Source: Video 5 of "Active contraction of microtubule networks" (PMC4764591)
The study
The authors add Taxol, which makes microtubules assemble rapidly and stabilises them, to nearly undiluted cytoplasmic extract from Xenopus laevis eggs. They load the extract into thin microfluidic channels and study how motor proteins organise the microtubules on a large scale, comparing measurements with physical models. There are no intact cells in view.

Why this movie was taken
It compares channels that differ in width. Each of the four panels is a representative experiment, labelled with its channel width W0: 0.16 mm (top left), 0.44 mm (top right), 0.9 mm (bottom left) and 1.4 mm (bottom right). All channels are 125 µm high and all extracts have 2.5 µM Taxol; no motor inhibitor is described for these experiments. The grey signal is fluorescently labelled (Alexa-647) tubulin, both in microtubules and unpolymerised, imaged at low magnification (2x, spinning disk confocal). The clock shows minutes:seconds, from 00:00 to 45:00, about 20 s per frame; imaging starts about 1 min after Taxol addition. Scale bar 1000 µm.

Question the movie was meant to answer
How does the distribution of microtubules in the channel change over time, if at all, and does this depend on channel width?

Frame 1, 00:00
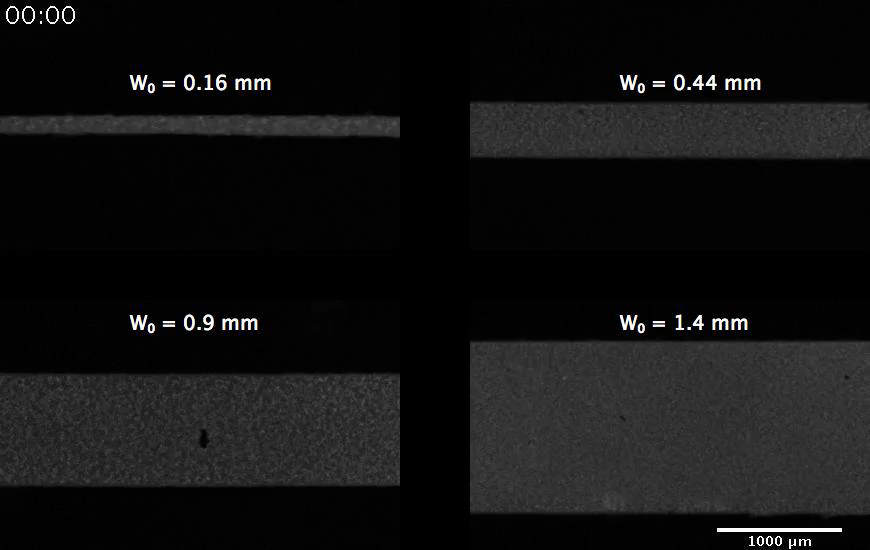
Egg cytoplasm, freed from its cells, still carries what builds a spindle: abundant tubulin, ATP and motors. Taxol drives that tubulin into many short, stable microtubules, so growth and shrinkage matter less and motor activity should dominate their arrangement. In related extracts, dynein walks toward minus ends and, by carrying one microtubule along another, gathers those ends into asters; kinesin-5 crosslinks microtubules and slides antiparallel ones apart. No motor is inhibited here, so all can act. The four channels ask whether such local, micrometre-scale forces add up to movement of material across a millimetre, and whether its extent or pace depends on the distance between the walls. A process set only by local chemistry should look alike in every channel, whereas transport or stress across the whole network could carry a signature of width.

About a minute after Taxol addition, the microtubules have no large-scale order: tubulin fills every channel from wall to wall at nearly even density, with no depleted margin. Fine mottling, clearest at 0.9 mm, probably reflects early local clustering, but single filaments and asters are unresolved at this magnification. Because free tubulin also fluoresces, this even signal cannot show how much has already polymerised.

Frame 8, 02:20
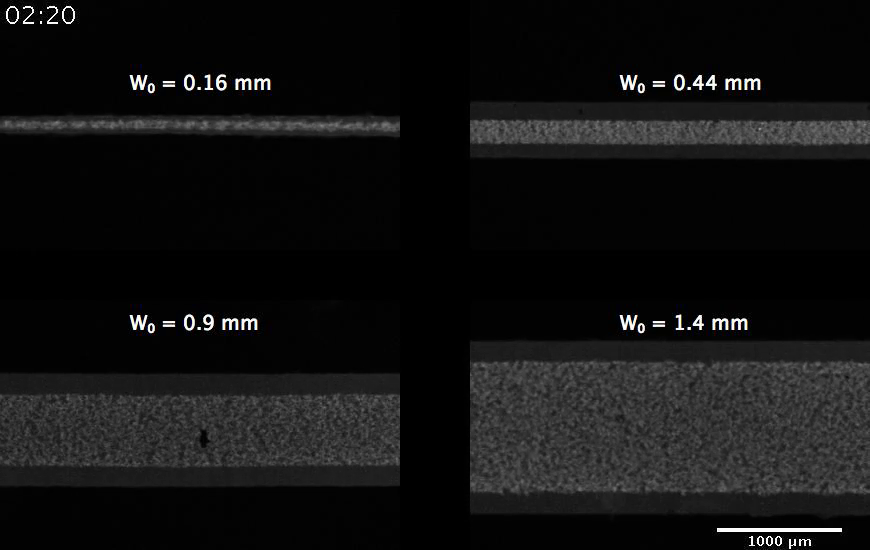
The microtubules have become a connected, contracting network that pulls away from both walls and draws toward the midline in every channel. Its edges stay sharp and the network brightens, most obviously at 0.44 mm, while the total tubulin signal in each field stays constant, so polymer is being concentrated by transport rather than lost at the margins. The dim, even signal left against the walls is probably mostly unpolymerised tubulin in cytosol, through which the network moves. Coarser mottling fits motors, probably dynein, gathering minus ends into asters that remain linked and pull on one another; this movie does not identify the motor.

Width already matters. Clear detachment is visible by 00:40 at 0.44 and 0.9 mm, but only around 01:20 at 1.4 mm. The network now spans about two-fifths of the 0.44 mm channel, two-thirds at 0.9 mm and three-quarters at 1.4 mm. Each edge has retreated a similar distance, 0.11–0.17 mm, but not at a common speed: by this frame the 1.4 mm edges advance at about 2 µm/s, against 1 µm/s at 0.9 mm and under 0.5 µm/s at 0.44 mm. The later start and faster edges of the widest network happen to offset each other. Small differences in starting time between experiments could also contribute.

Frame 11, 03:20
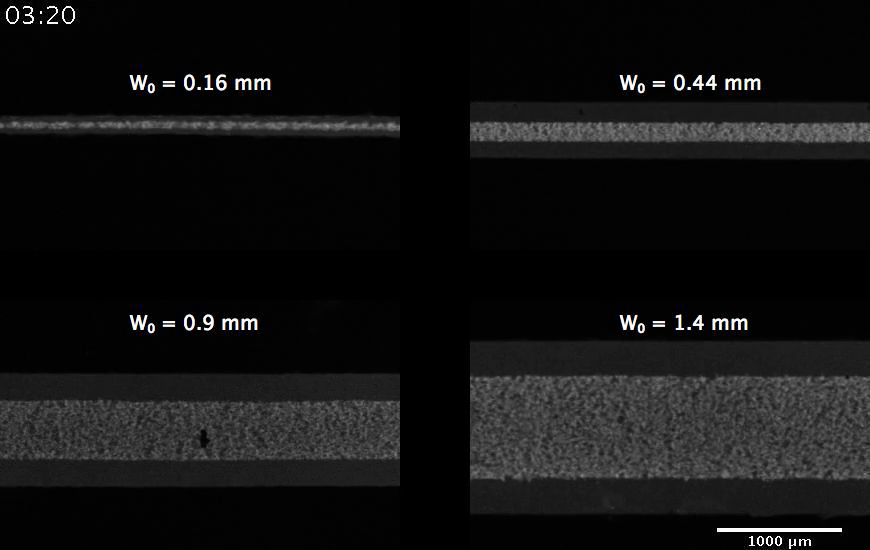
The networks keep contracting by shortening throughout, and the widest moves its edges fastest. Over this minute each edge advances about 0.12 mm at 1.4 mm, 0.05 mm at 0.9 mm and 0.02 mm at 0.44 mm. Inside the two wider networks, patches of microtubules move inward at speeds that fall steadily from each edge to zero at the midline. That is the pattern expected when every part of the network shortens at nearly the same rate and small local displacements add up, so edges farther from the midline move faster; it does not fit a pull confined to the edges.

The three networks accordingly lose a comparable fraction of their width, about a fifth. The narrower ones, which started sooner, now span about a third (0.44 mm) and half (0.9 mm) of their channels, against about three-fifths at 1.4 mm.

At 1.4 mm, a notch in the edge persists as it travels inward, so linked microtubules move together. Both edges there are some 15% brighter than the middle, so microtubules accumulate at the moving rim, probably because the rim meets cytosol rather than more network and can compact first.

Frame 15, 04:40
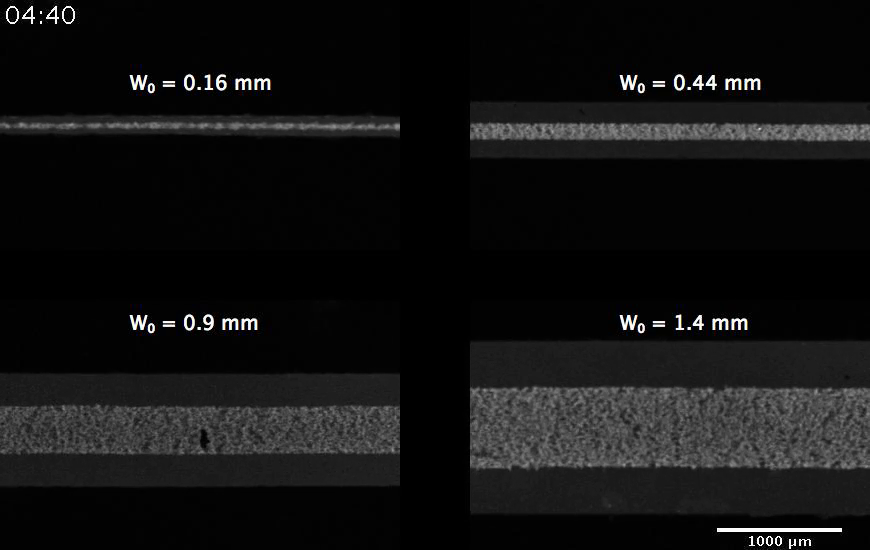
The networks are still contracting but now losing speed, as if the inward pull is meeting growing resistance. At 1.4 mm each edge moves about 0.09 mm in 80 s, little more than half its earlier pace, and slows further within the interval. Each edge advances roughly 0.04 mm at 0.9 mm and 0.01 mm at 0.44 mm. The loss of width is now about 22% at 1.4 mm, 19% at 0.9 mm and 15% at 0.44 mm: edge speed still rises with size, as expected if shortening is spread through the network, but the network that started first is beginning to fall behind.

The networks now span about 29% (0.44 mm), 42% (0.9 mm) and 46% (1.4 mm) of their channels. As microtubules become denser, crowding probably opposes motor-driven gathering; fluid drag or weakening motor activity could also slow the edges. The 1.4 mm network also slides about 0.06 mm along its channel as a whole, with every stretch moving alike, so the shortening in view is transverse and the sliding is carriage by flow or by a pull from outside the field. The 0.16 mm network has condensed into a thin, beaded cord, only a few resolvable units across, too narrow to measure reliably.

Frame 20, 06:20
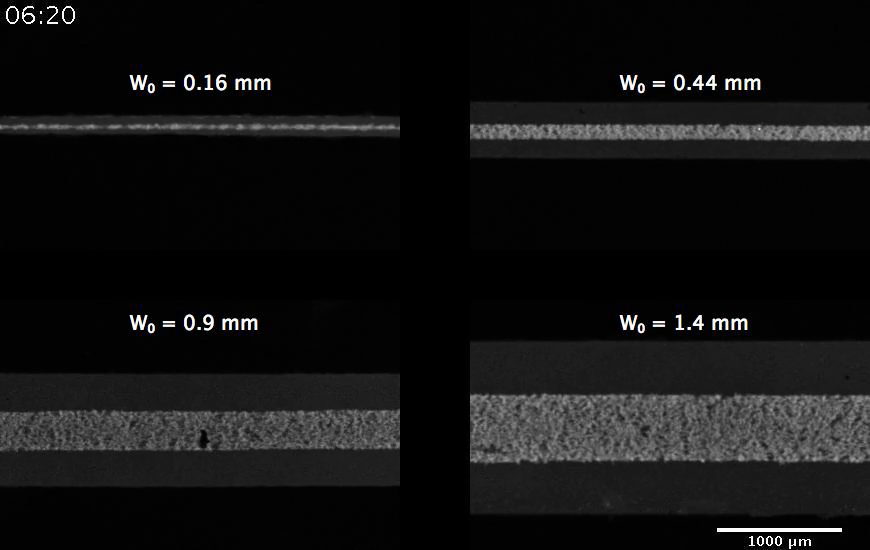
The networks are still being compacted by their motors but are settling, and the narrowest measurable one is nearly done. At 1.4 mm each edge advances only about 0.05 mm in 100 s, roughly half its previous pace, and most quickly early in the interval. Each edge moves about 0.035 mm at 0.9 mm, but no more than 0.01 mm, near the measurement limit, at 0.44 mm. The wider two lose nearly a fifth of their width and the 0.44 mm network about a tenth, so the similar fractional shortening noted earlier no longer holds.

The networks now span about 26% (0.44 mm), 35% (0.9 mm) and 39% (1.4 mm) of their channels. That convergence suggests they may be approaching a similar final fraction, as if contraction stops at a preferred microtubule density. Running out of motor energy on a fixed schedule explains less well why the earliest starter slows first. Small voids persist inside the 1.4 mm network, so compaction has not made it uniform. The 0.16 mm cord, long free of its walls, now slides along its channel at about 2 µm/s without visible stretching, carried by flow or pulled from beyond the field.

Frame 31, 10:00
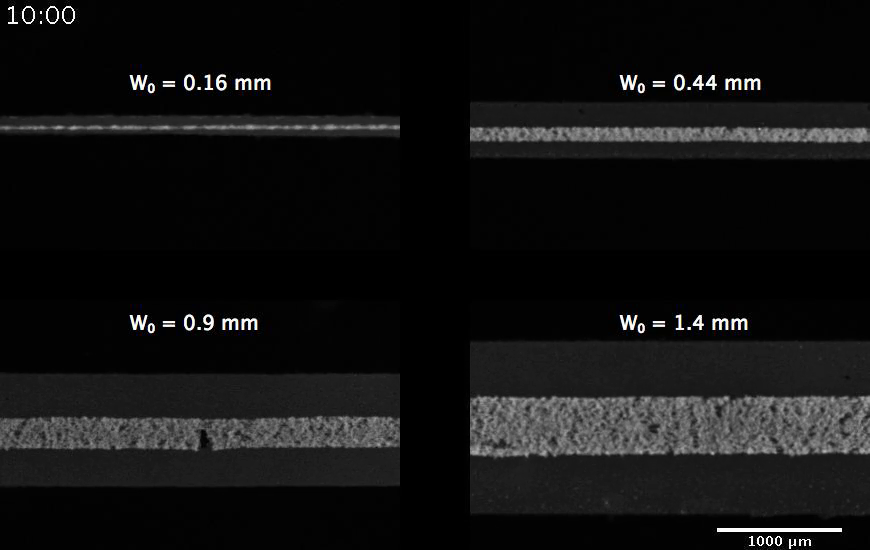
Motors are still compacting the microtubules, but the networks are now close to the point where the pull is balanced. At 1.4 mm the network loses about 14% of its width in 220 s, mostly in the first half. The 0.9 mm network loses about 21%, and the 0.44 mm network only about 7%. They now span about 33%, 27% and 25% of their channels. This continuing convergence, with further brightening, supports a limiting density set by crowding, although waning motor activity is not excluded and compaction in depth is not visible.

The edges no longer advance equally: at both 0.9 and 1.4 mm one edge moves about 0.055 mm and the other less than 0.02 mm, and the 0.44 mm network shifts about 0.02 mm as a body off the midline. Having let go of both walls, the networks are carried sideways as they shrink, probably by weak fluid flow. They also move lengthwise: the 0.16 mm cord slides over 0.5 mm along its channel, the others less than 0.1 mm. At 0.9 mm a small void beside the stationary dark gap breaks through the edge to form a notch. The gap is darker even than polymer-poor cytosol, so it may be a bubble or debris excluding extract, or a mark blocking light; whether it helped open the notch is unclear.

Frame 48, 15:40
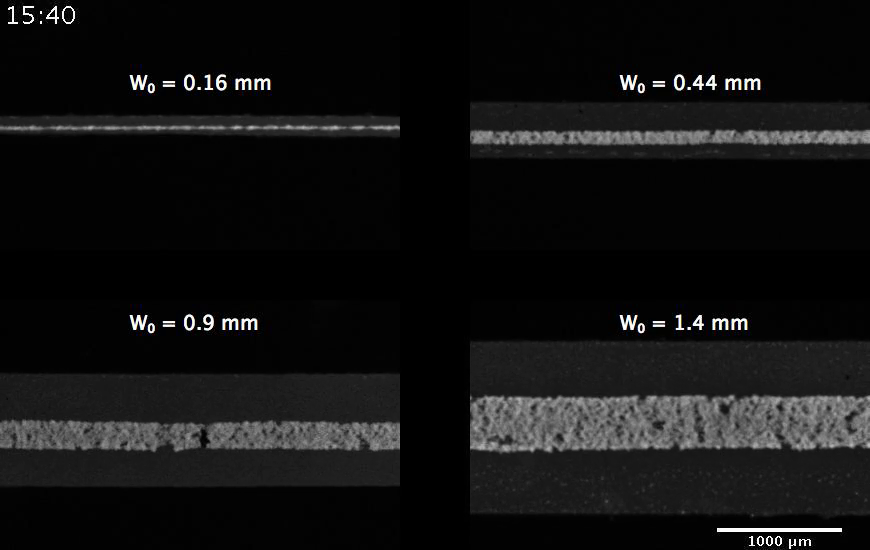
The motors now achieve only slow transverse compaction, but strain along the networks becomes visible. The 0.9 mm network, which had crept along its channel at about 0.3 µm/s, abruptly starts sliding from about 14:40 at up to 5 µm/s. Its trailing part moves faster than its leading part, so the stretch in view shortens lengthwise. Probably the network tore beyond the field and its freed end is being drawn in; in another channel of this study a contracting network thins, breaks and its pieces draw apart. Flow could add to the slide, and the tear itself is not in view. The 0.16 mm cord also slides, about 1.4 mm, speeding up near 12:40.

At 0.44 mm a notch cuts about halfway across the network, and at 1.4 mm a void near one edge deepens. This fits long networks that cannot shorten freely along the channel, so that tension separates weakly linked clusters.

Over 340 s the 1.4 mm network loses roughly 8% of its width and the 0.9 mm network about 11%; the 0.44 mm network narrows by less than 10 µm. They now span about 30%, 24% and 23% of their channels, still consistent with a similar final density. Small bright specks become more numerous in the cytosol at 1.4 mm, perhaps microtubule clusters formed from leftover tubulin, though aggregates are possible.

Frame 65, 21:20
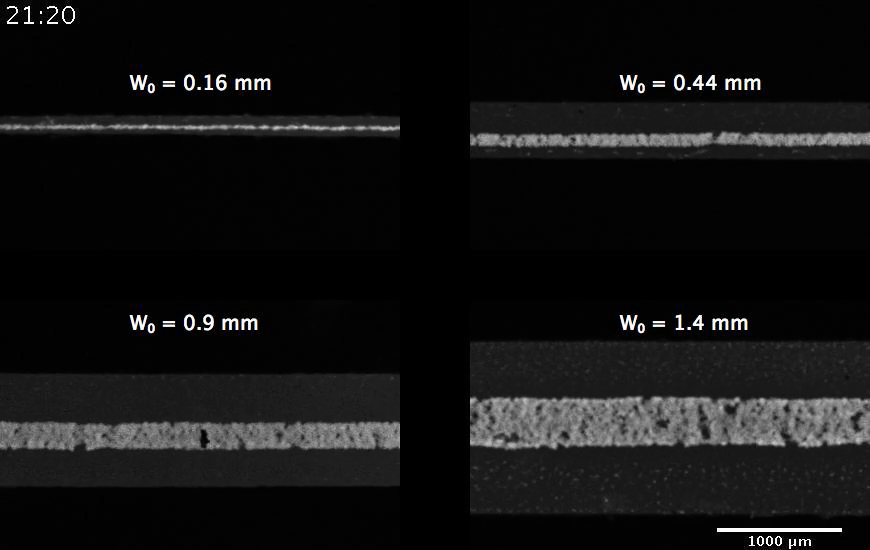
The motors have little transverse compaction left to do, and the networks now shorten along their length where an end seems to have been freed. The 0.9 mm network keeps sliding, 0.6–1 mm in this interval, and slows from about 4 to 1–2 µm/s; its trailing part still moves faster, so the stretch in view shortens by about a fifth and grows brighter. The 0.16 mm cord, sliding at 4 µm/s, halts within about 40 s near 18:00–18:20, then creeps back with one end moving fastest, so it shortens too. Uniform flow would carry every stretch alike; contraction toward a part still held, after a break or release outside the field, explains the difference in speed better.

At 0.44 mm the notch deepens until only a thin bridge, about a quarter of the usual signal, joins the two sides. At 1.4 mm the largest voids stay in place but open and darken, as expected if clusters keep condensing while weak links between them give way. Over 340 s the 1.4 mm network still loses about 9% of its width, reaching about 28% of its channel; the narrower two lose only 10 µm or so.

The 0.9 mm network passes the stationary dark gap without leaving a torn wake, so the gap is more likely a mark blocking light. Specks keep multiplying in the cytosol at 1.4 mm, consistent with new small microtubule clusters outside the network.

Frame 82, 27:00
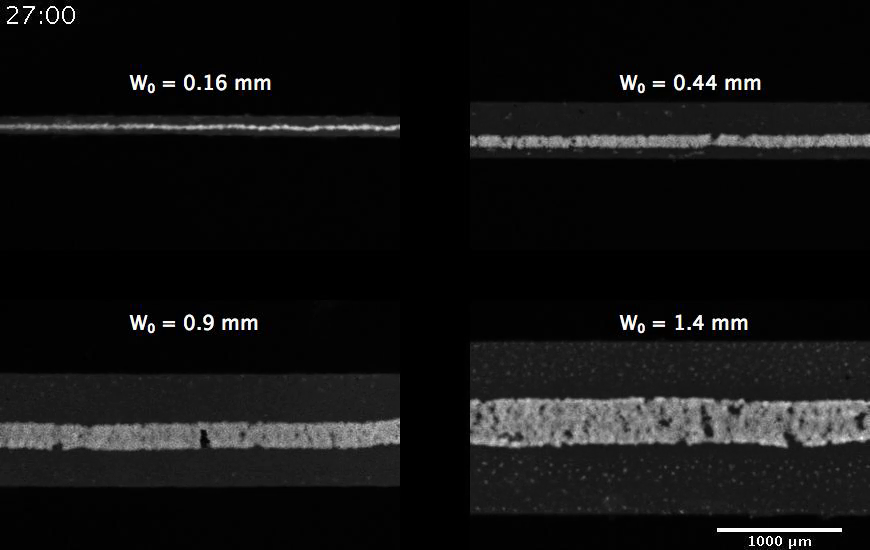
The motors' transverse compaction has almost ended, but the 0.9 mm and 0.16 mm networks are still shortening along their length. At 0.9 mm the trailing notch travels roughly 0.35 mm and the leading one less than 0.2 mm, so the stretch between them shrinks by about 8%. Its small voids and notches close and its texture evens out, as expected if the material is squeezed together lengthwise. Its trailing end tilts toward one wall and a stretch starts to bow off line. The 0.16 mm cord shortens by perhaps 15%, gathers signal in view, and starts to kink. Internal contraction after an end was freed probably explains both, though uneven flow could also compress the networks.

At 1.4 mm the network loses only about 20 µm, reaching roughly 26% of its channel, while 0.44 mm barely changes; the plateau fits a limiting density. The largest 1.4 mm voids stay in place and one edge notch opens further, so gap opening differs between experiments. Specks in its cytosol brighten but no longer increase in number, consistent with small clusters growing or merging. They drift slowly along the channel, about 0.05 mm, past a network that moves less, which shows weak flow; on one side they also approach the network by about 0.03 mm.

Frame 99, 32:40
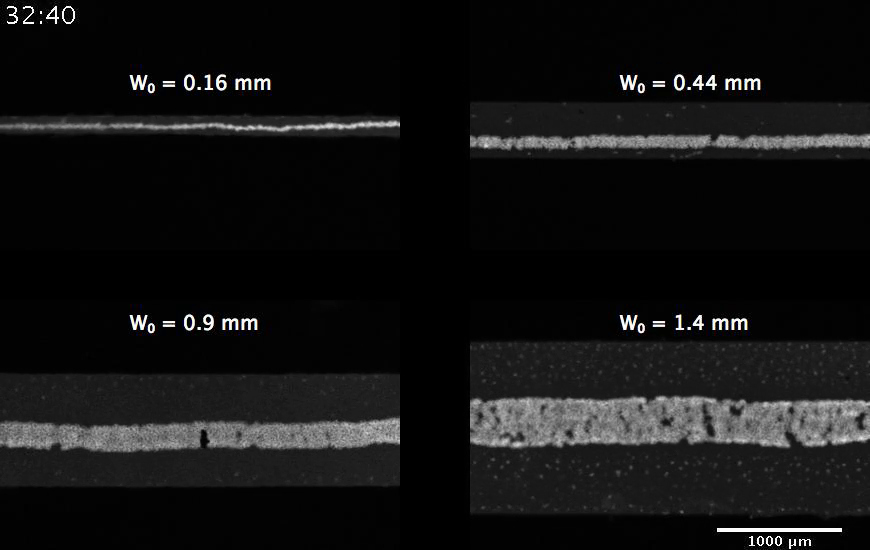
The networks have reached a near-steady width: the motors produce no measurable transverse compaction. Widths at 0.44, 0.9 and 1.4 mm stay within a few micrometres, leaving the networks at roughly 21%, 22% and 26% of their channels. Starting widths that differ threefold thus end at nearly the same fraction, the strongest support so far for a common limiting density, although motors slowing with age could also help hold the plateau.

At 0.9 mm the notches move less than 0.05 mm and nearly keep their spacing, so both the sliding and the lengthwise shortening have almost stalled, while one stretch bows slightly further. The 1.4 mm voids stay in place but have stopped opening and begin to shrink, so tension around them may be falling.

The 0.16 mm cord still changes. It goes on shortening lengthwise, by roughly a tenth, bends more across its channel and brightens toward one end. The other end grows broader and more diffuse but loses no total signal, so microtubules are not being drained from it; it has probably spread or moved out of focus. Lengthwise shortening brings more cord into view and may be what pushes the unanchored cord into bends, although weak flow could contribute.

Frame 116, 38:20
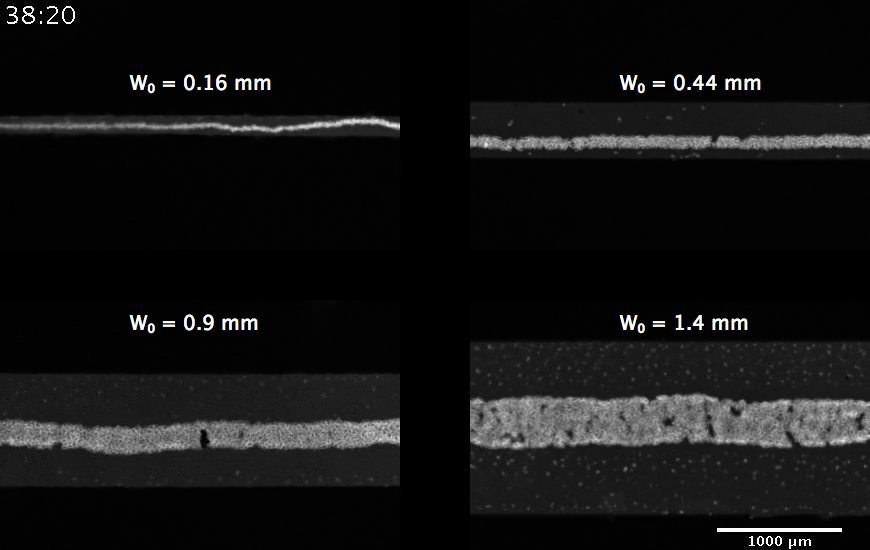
The motors no longer narrow the networks, and at 1.4 mm the network begins to spread again. Its width grows by about 13 µm, both edges moving slightly outward, and one stretch beside the elongated void bulges toward a wall. At the same time the voids close in place: the elongated one loses more than half its area, and all voids together about a quarter. Tension around the gaps is probably relaxing, perhaps as motors weaken, or slow lengthwise squeezing closes the gaps and pushes material sideways; local motor-driven rearrangement could also heal them. The 0.44 and 0.9 mm widths change by no more than a few micrometres.

The 0.9 mm network bows gradually, one stretch shifting toward a wall by roughly 15 µm relative to its neighbours, with both edges moving together, so this is bending rather than widening. Small voids there fade. The 0.16 mm cord arches about 25 µm further near its brighter end and still shortens by several per cent, while the other end grows broader and more diffuse without losing signal. Both networks shortened along their length before or while bending, so buckling under lengthwise compression is plausible; weak flow is not excluded.

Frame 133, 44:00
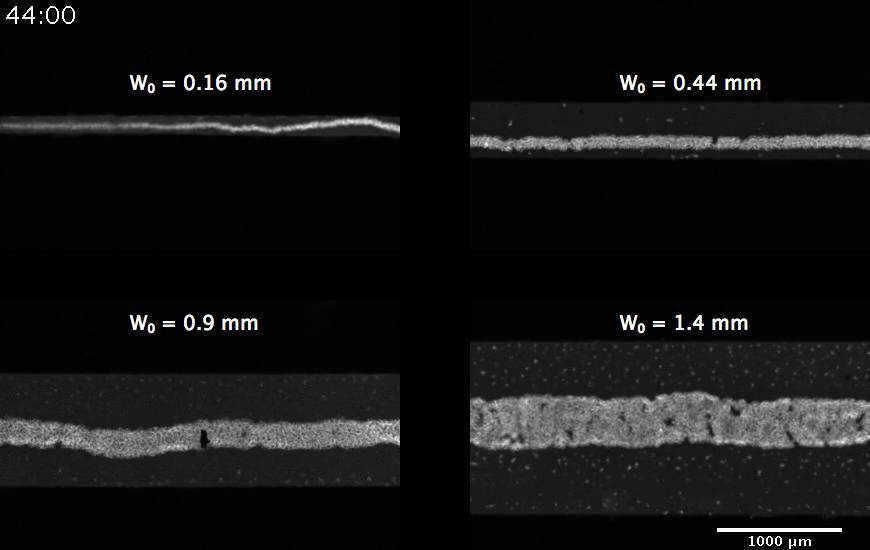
The motors hold the narrower networks at a steady width, near a fifth to a quarter of their channels, while the 1.4 mm network goes on spreading slowly. It gains about another 11 µm, reaching 28% of its channel and some 7% wider than at 32:40. Its edge notch and several voids narrow further without moving, and the bulge beside the elongated void grows. Falling tension, as motors weaken or lengthwise load builds, would explain spreading and closure together; local motor-driven rearrangement could also close the gaps. At 0.9 mm the bow deepens by about 25 µm, both edges moving together, while its notches nearly keep their spacing, so little new compression in view drives it; compression stored earlier, forces from outside the field or weak flow could. The 0.16 mm cord has nearly stopped bending.

Across these single experiments, wider networks start later and move their edges faster, yet finish at similar fractions of their starting widths. That fits contraction spread through the network toward a common density, probably where motor-driven gathering balances crowding. The late spreading at 1.4 mm suggests that this balance can shift. Without motor inhibition or a later ATP test, a contribution from ageing motors remains possible.

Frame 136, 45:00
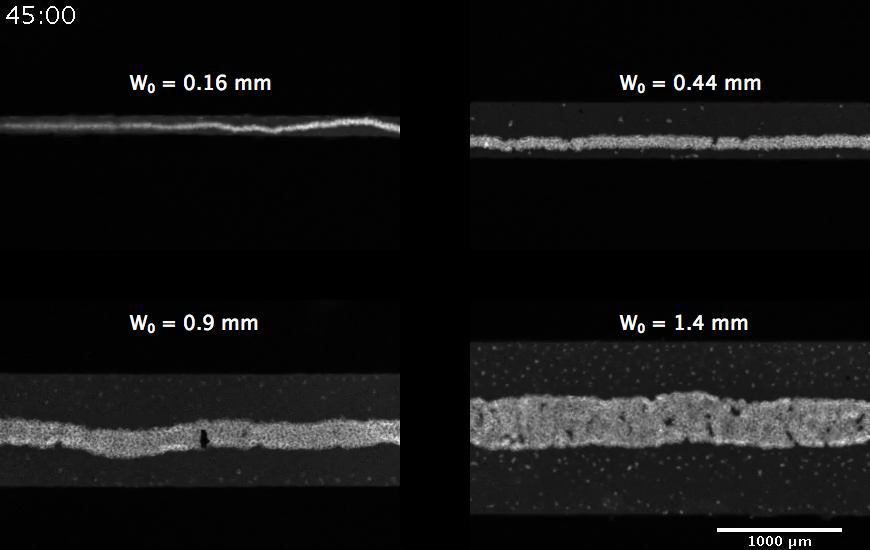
The motors produce no visible change in the networks over this last minute: widths, bends, notches and voids all stay the same within frame-to-frame variation in every channel. The bowing at 0.9 mm and the spreading and void narrowing at 1.4 mm are too slow to detect over so short a time, so this stillness neither supports nor weakens the relaxation I proposed. Nor does it show that the motors have stopped, because motor pulling balanced by crowding would look just as still at this magnification.

At 1.4 mm, small bright specks remain scattered through the cytosol, now even close to the network, where a speck-free strip lay at 15:40. They have filled that strip by creeping toward the network over many minutes, a few micrometres per minute at most, while also drifting along the channel. Weak flow probably carries them, although sparse microtubules linking them to the network could pull as well. None visibly joins the network in this minute. If they are microtubule clusters, they are at most loosely coupled to it, because linked material crossed hundreds of micrometres within minutes.

